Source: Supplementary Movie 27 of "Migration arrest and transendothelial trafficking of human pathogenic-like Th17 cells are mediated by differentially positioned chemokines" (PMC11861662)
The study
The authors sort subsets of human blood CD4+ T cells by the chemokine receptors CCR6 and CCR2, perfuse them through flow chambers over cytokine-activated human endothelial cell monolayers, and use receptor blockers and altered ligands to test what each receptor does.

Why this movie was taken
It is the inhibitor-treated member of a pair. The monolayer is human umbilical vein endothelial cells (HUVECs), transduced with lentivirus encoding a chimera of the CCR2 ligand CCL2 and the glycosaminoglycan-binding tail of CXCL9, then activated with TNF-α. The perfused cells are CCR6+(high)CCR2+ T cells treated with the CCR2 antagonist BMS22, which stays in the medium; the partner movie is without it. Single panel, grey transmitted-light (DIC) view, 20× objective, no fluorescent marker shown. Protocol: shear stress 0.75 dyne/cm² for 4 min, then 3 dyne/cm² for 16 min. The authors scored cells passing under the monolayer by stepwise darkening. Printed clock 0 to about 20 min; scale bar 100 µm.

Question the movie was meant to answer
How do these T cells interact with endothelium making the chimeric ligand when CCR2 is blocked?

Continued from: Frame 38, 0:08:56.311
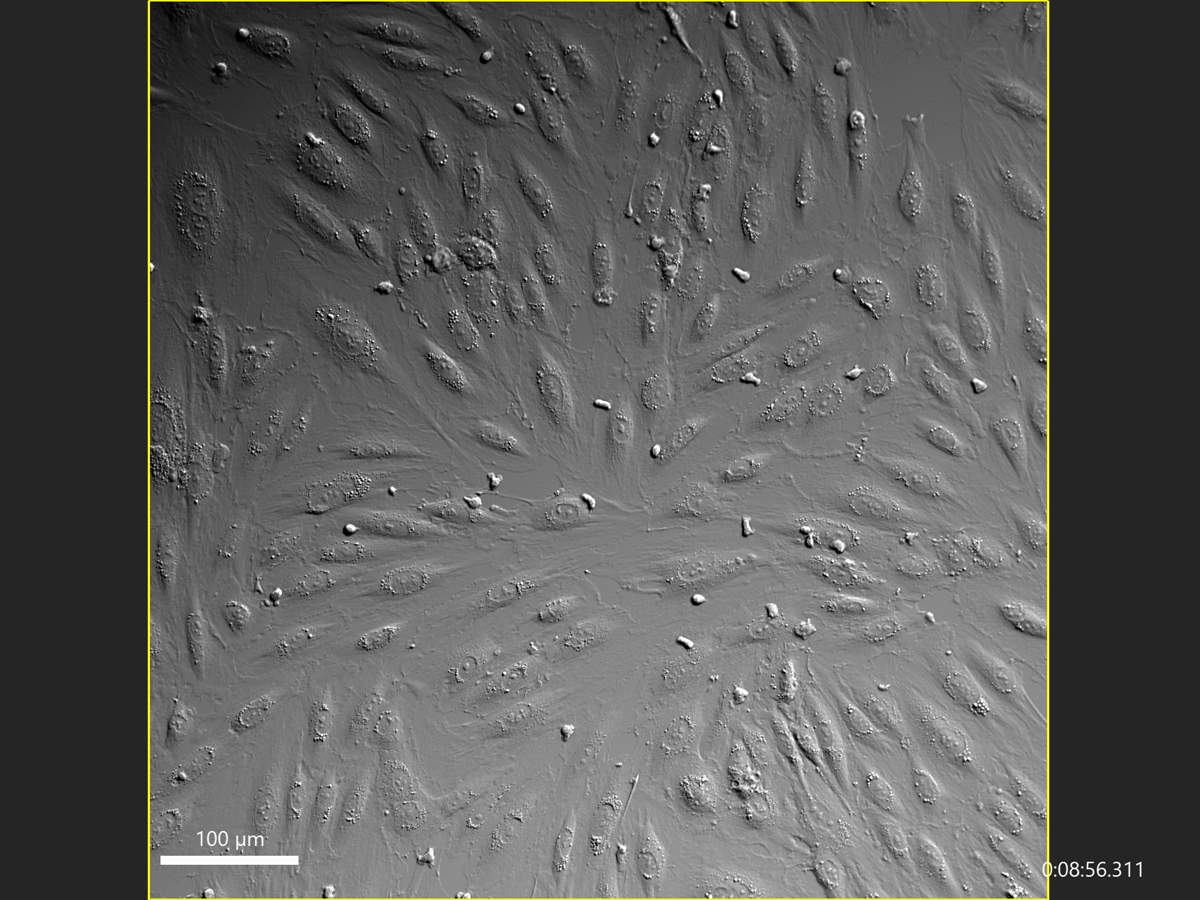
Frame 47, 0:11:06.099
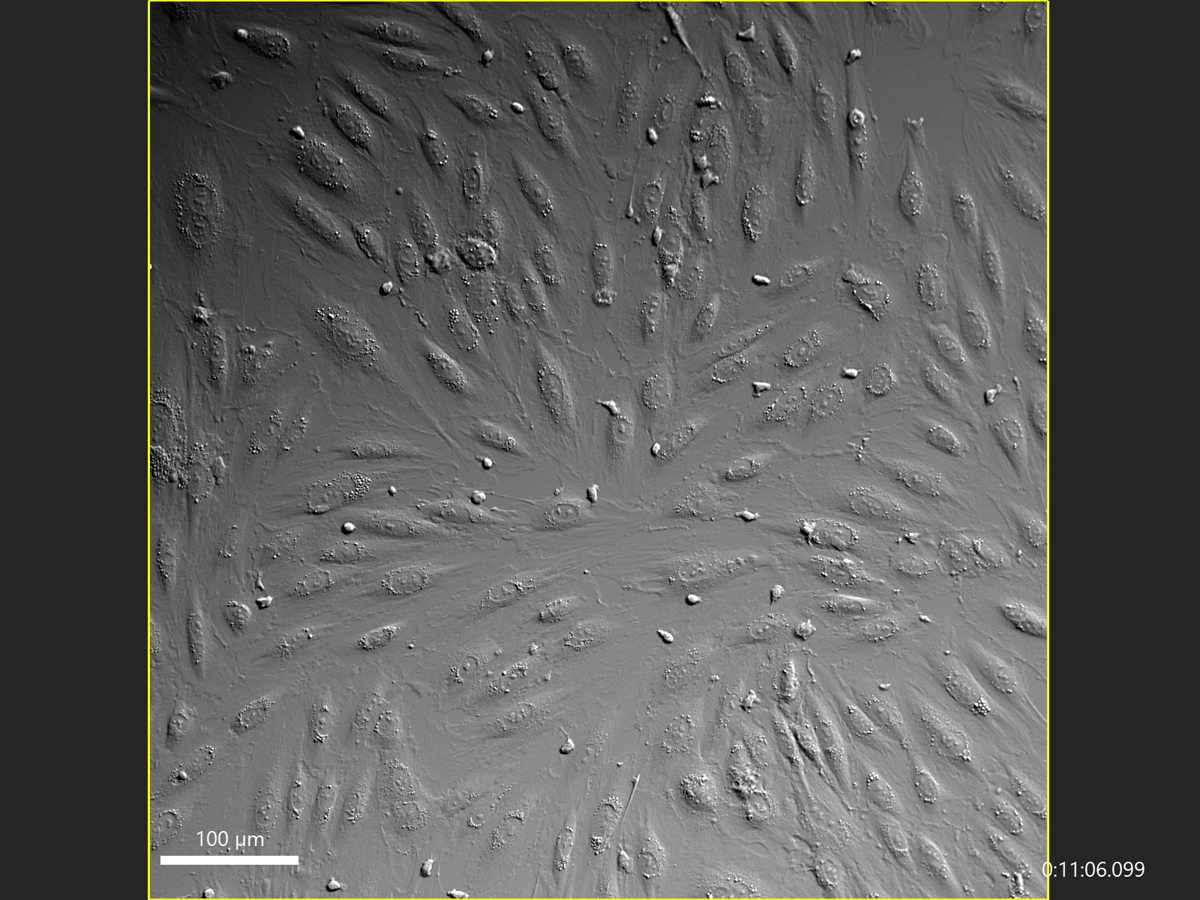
Several T cells complete crossing with CCR2 blocked, while most others keep crawling on the endothelium. Beside the granular HUVEC cluster at upper right, a bright, compact T cell feeds into a grey lobe from about 8:56 and has no bright part left by 10:23. The cell on the granular HUVEC toward the top darkens by about 9:40, and the one near the lower edge by about 10:50. On the right, one of two adjacent T cells shortens at a HUVEC's margin from a bright block at 9:40 to a wedge at 10:08 and then a flat grey patch within that HUVEC's outline. Each bright part shrinks as the grey part grows, and each body then stays grey or slides on. That is transmigration by stepwise darkening, in these cells mostly over one to two and a half minutes.

Most others stay bright and mobile. Two cells move about 14-16 µm in opposite directions, roughly 6-7 µm/min, while a round cell at one HUVEC's tip hardly moves. The central rod extends a thin process toward a neighbouring HUVEC nucleus, probably an actin-driven protrusion probing the surface.

With the left-edge cell, about five have now crossed, against some thirty still above the sheet. If BMS22 blocks fully, CCR6 or another receptor can probably support some crossing.

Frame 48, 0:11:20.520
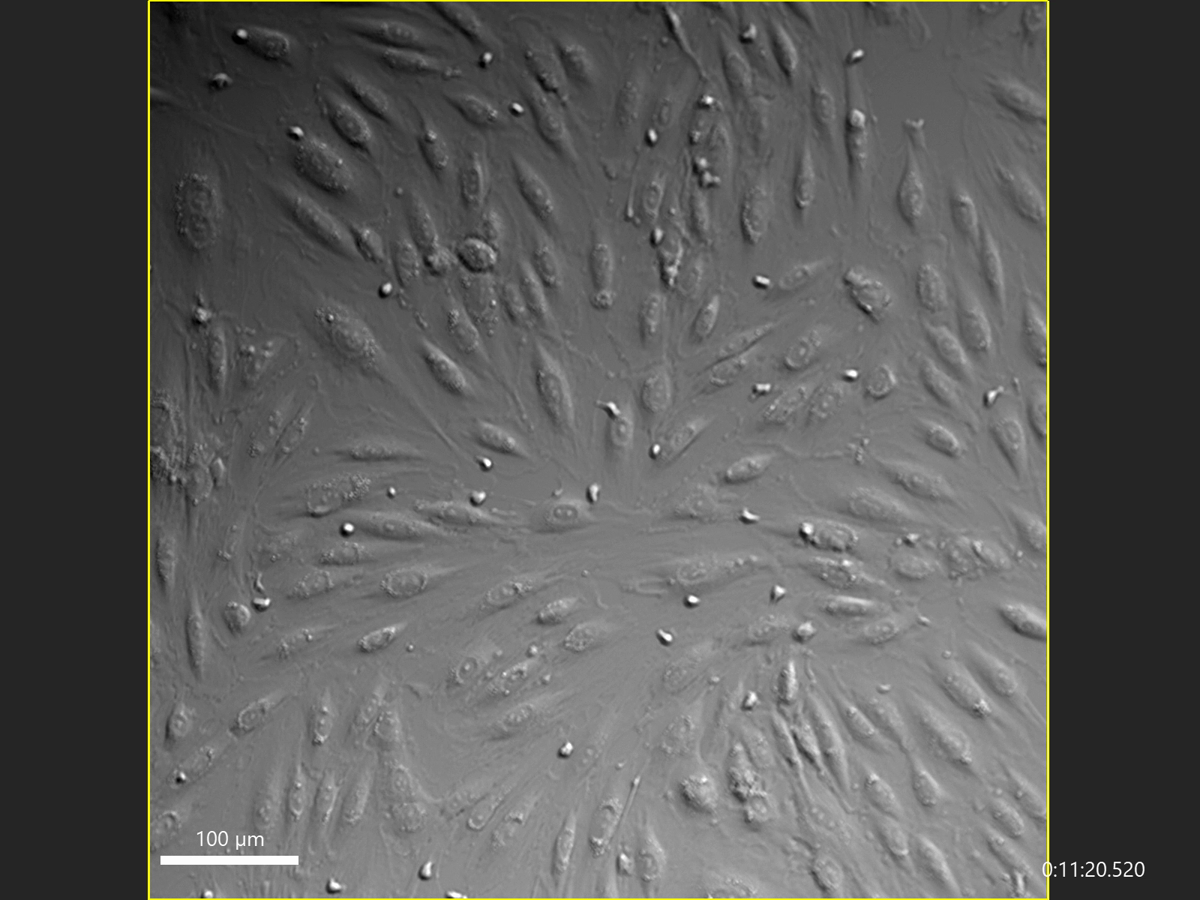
The T cells stay attached and essentially in place over these 14 s, so adhesion under CCR2 blockade still withstands 3 dyne/cm², with no new crossing. Nearly every bound lymphocyte can be matched to its earlier position within a few micrometres, which at the crawling speeds seen before is about all that could be expected. One cell between HUVECs right of centre changes from a rounded body with a trailing point to a more triangular outline, probably from actin protrusion and tail retraction, although defocus could contribute.

The focal plane has shifted and softens the HUVEC granules, nucleoli and borders, and the flat grey T cells blur with them. The bright T cells, including the round ones, keep strong contrast. This fits the grey cells lying within or under the sheet and the bright ones standing above it, although a single defocused frame is only weak support. Brightening or apparent rounding here should not be read as biology. The endothelial sheet itself is unchanged, with no sign of retraction or gaps.

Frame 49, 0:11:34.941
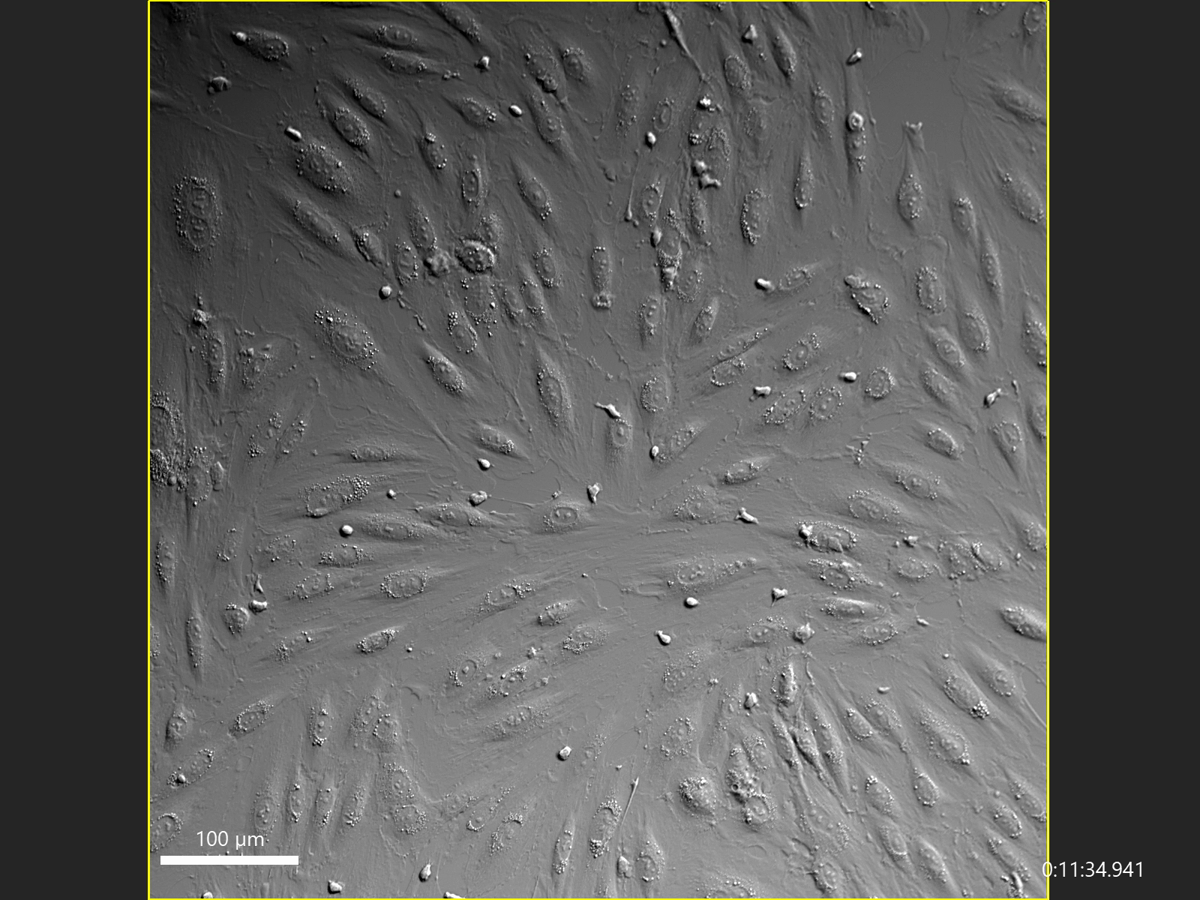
The T cells hold their positions over these 14 s, so adhesion under CCR2 blockade remains stable at 3 dyne/cm² and no further cell starts to cross. Almost every bound lymphocyte can be matched to its previous position, apart from a shift of a few micrometres shared with the HUVECs.

Focus has returned to the monolayer, sharpening HUVEC granules, nucleoli and borders, and this supports reading the previous softening as optical. It also shows that several T cells are polarised rather than round. The one at the upper end of a central HUVEC has a compact body and a narrow process, and another, near the HUVEC with two prominent nucleoli, looks broad and lobed. These shapes probably reflect actin protrusion and actomyosin contraction, but some may have been hidden by defocus rather than formed just now.

The cells that darkened earlier, including those beside the upper-right granular HUVEC and near the lower edge, are still flat and grey in this sharp focus, so their darkening was not optical. The ring-like body at a HUVEC tip toward the upper right has been there since the start and is part of the monolayer, not a T cell. Most T cells remain bright above an intact sheet.

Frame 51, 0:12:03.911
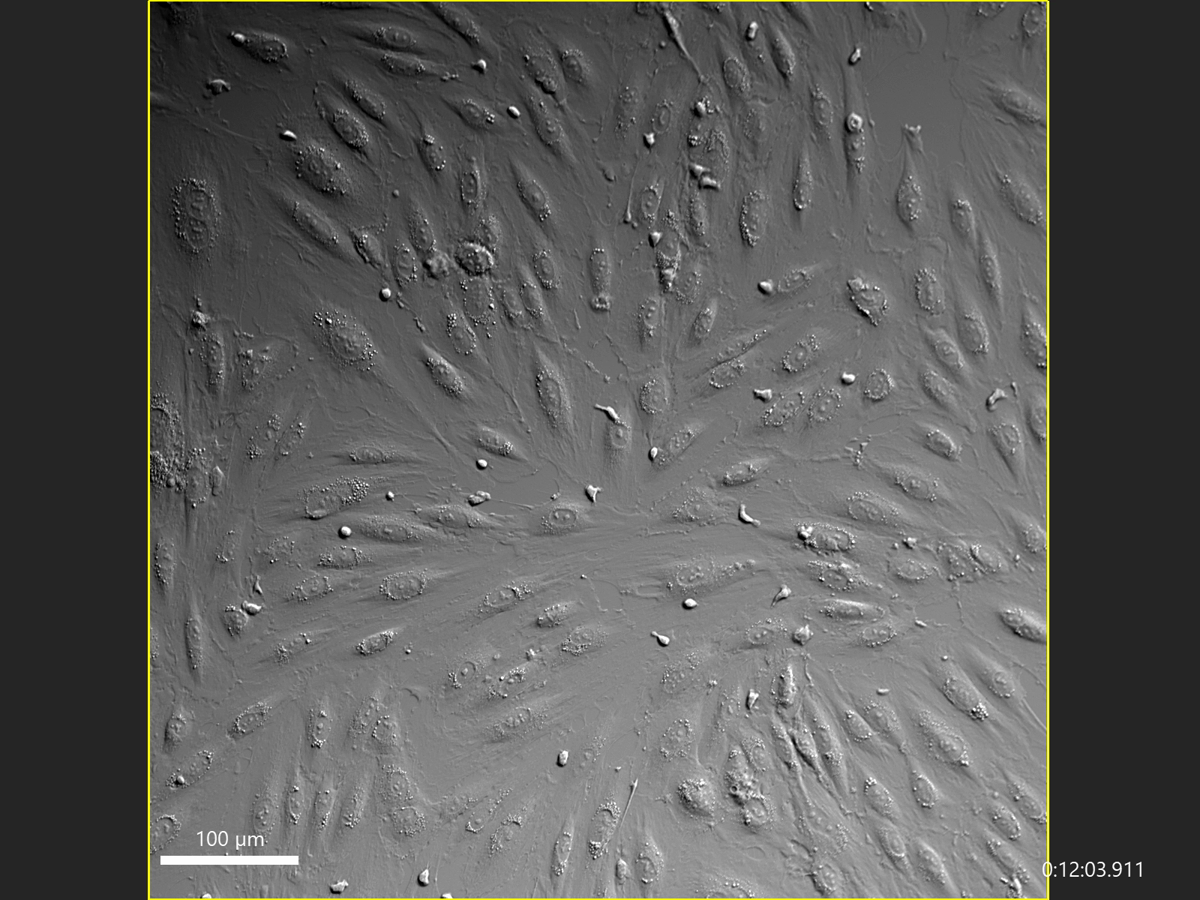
The bound T cells keep remodelling and crawling slowly on the endothelium, so CCR2 blockade still leaves their motility intact, and no new crossing begins. A T cell right of centre, beyond the end of a long granular HUVEC, changes from a lobed body into a bent rod over these 29 s. Another just below it narrows, draws out a tapered tail and moves roughly 5 µm relative to the HUVECs. Such a tail probably reflects actin protrusion at the front and slow integrin release at the rear. Toward the upper right, an elongated cell instead becomes more compact, so spreading and contraction alternate among neighbours under the same flow.

The cells that have gone under stay flat and grey with the monolayer in focus. The one at the upper-right granular HUVEC has now begun to pass along that cell's edge toward its nucleus, which suggests that T cells go on moving after they cross. Nearly all the others stay bright above an intact sheet, so adhesion still outpaces crossing.

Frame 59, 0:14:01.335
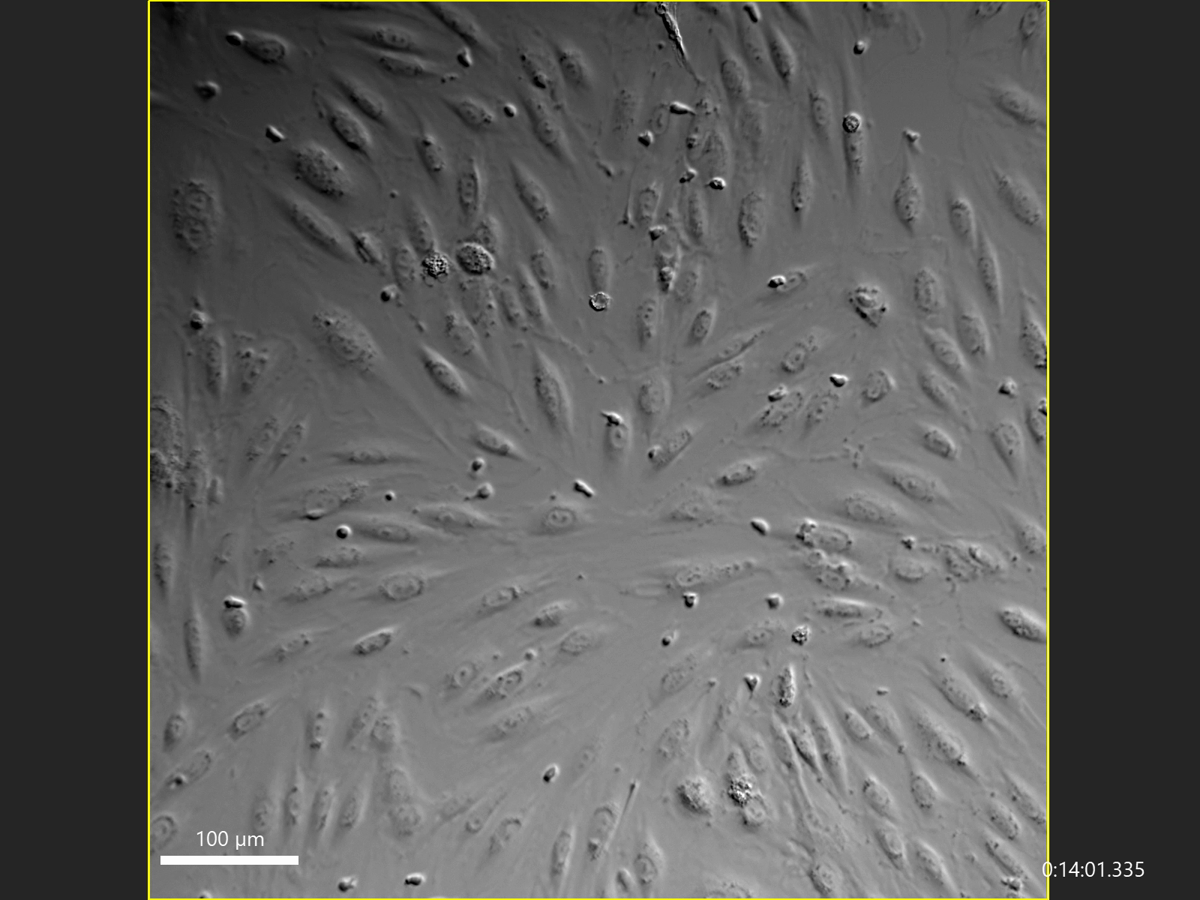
The arrested T cells keep crawling by cycles of extension and contraction on the endothelium, and one more starts to cross with CCR2 blocked. The bent rod right of centre straightens to about 18 µm by 13:02, then shortens, ending about 12 µm on. Its tapered neighbour thins over the same period, then pulls into a compact wedge by 13:46. This probably reflects actin extension followed by actomyosin retraction as rear integrins release. A lower-central cell covers about 10 µm in a different direction, while a round cell at left stays put.

At the lower end of a HUVEC near the centre, a T cell that had been bright and still for minutes begins to shrink and grey from about 12:48. The T cell that crossed earlier at upper right now lies within the outline of the granular HUVEC, overlapping its nucleus, which fits movement underneath.

Greying alone can mislead: a cell near a HUVEC at upper right flattens and greys around 12:33-12:48, then brightens by 13:46, so it was probably spread on top or withdrew. The last frame's widespread darkening is a focus shift, probably to just above the sheet, in which the round T cells on top keep strong contrast while the flat ones fade with the HUVECs.

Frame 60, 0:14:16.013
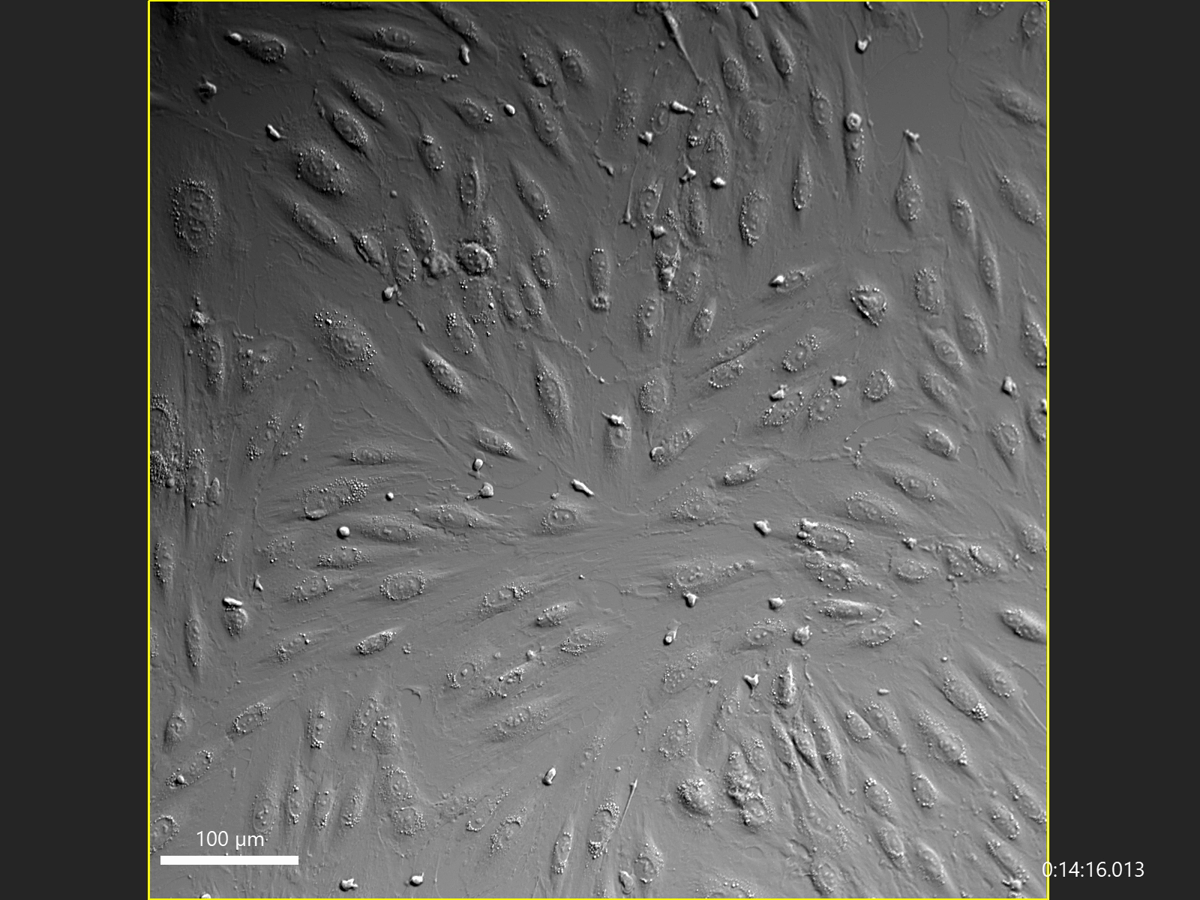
The T cells hold firm on the endothelium over these 15 s. Nearly every bound lymphocyte keeps its place relative to the HUVECs, so integrin adhesion under BMS22 still resists 3 dyne/cm².

Focus has returned to the sheet, restoring its granules, nucleoli and fine borders, which confirms that the last widespread darkening was optical. Right of centre the former bent rod now looks compact and lobed, and a cell further down looks forked. Both are probably extending actin protrusions, though the earlier defocus may have hidden these shapes.

The T cell at the lower end of the HUVEC near the centre is now partly grey, with only a bright crescent left. It stood out sharply when focus was above the sheet, so part of it is probably still on top while the grey part has slipped under. This reads as crossing in progress despite BMS22.

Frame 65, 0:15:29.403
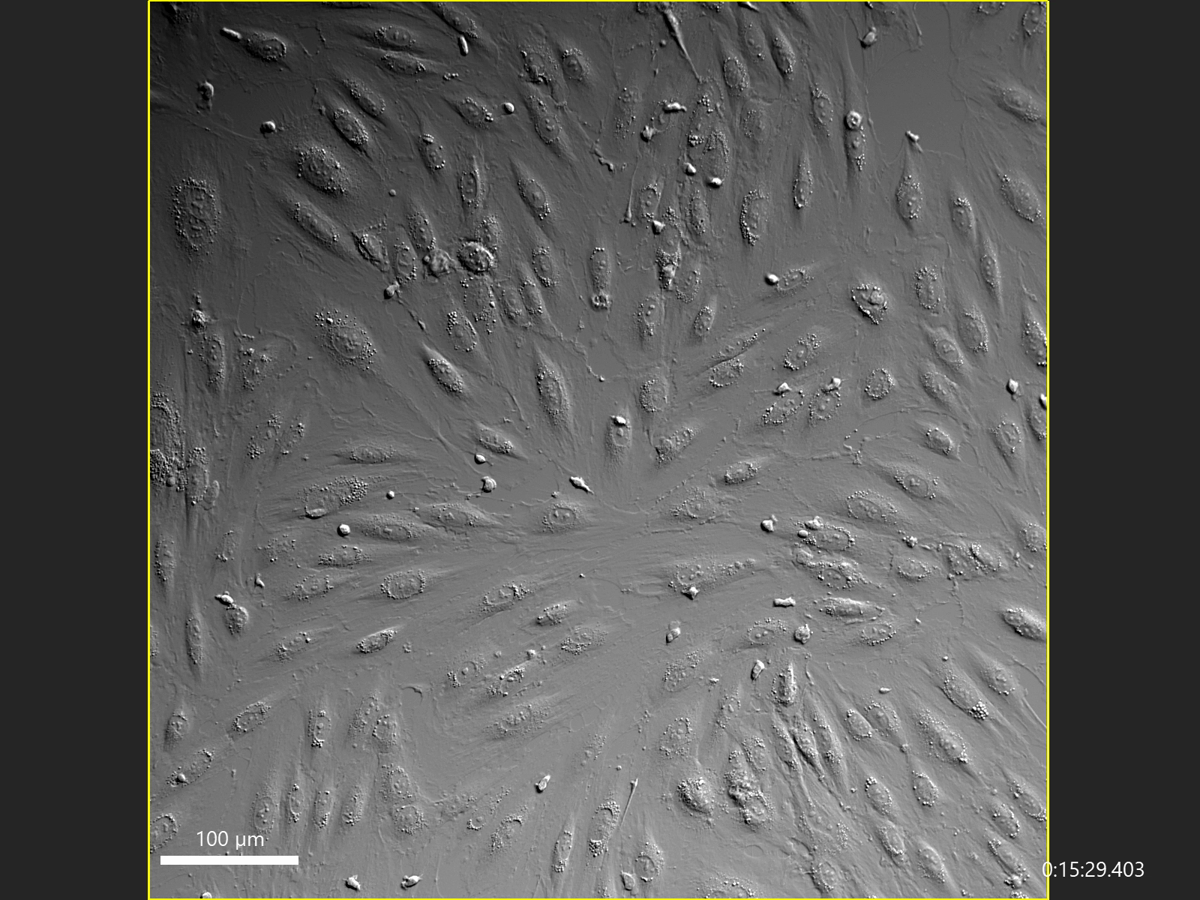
Another T cell finishes crossing this CCR2-blocked endothelium while the rest continue to change shape and crawl slowly. At the lower end of the HUVEC near the centre, the remaining bright crescent disappears by about 14:45, about two minutes after the cell began to grey, and a flat body is left within the HUVEC's granular outline. The earlier crosser at the upper-right granular HUVEC shifts within that cell's outline, away from where it entered.

On top, the cell that had pulled into a wedge right of centre draws out into a rod about 16 µm long by 15:00, and the forked cell below it resolves into a single elongated body that shifts roughly 10 µm, about 8 µm/min. One protrusion has probably won over competing ones, with integrins released along the losing edge. Elsewhere, an elongated cell beside an upper-right HUVEC rounds up without detaching.

The T cell under the long granular HUVEC right of centre moves onto that cell's margin and ends smaller and darker, and two others over neighbouring HUVEC nuclei on the right look flatter and greyer. These could be spreading on top, so they need sustained darkening before scoring.

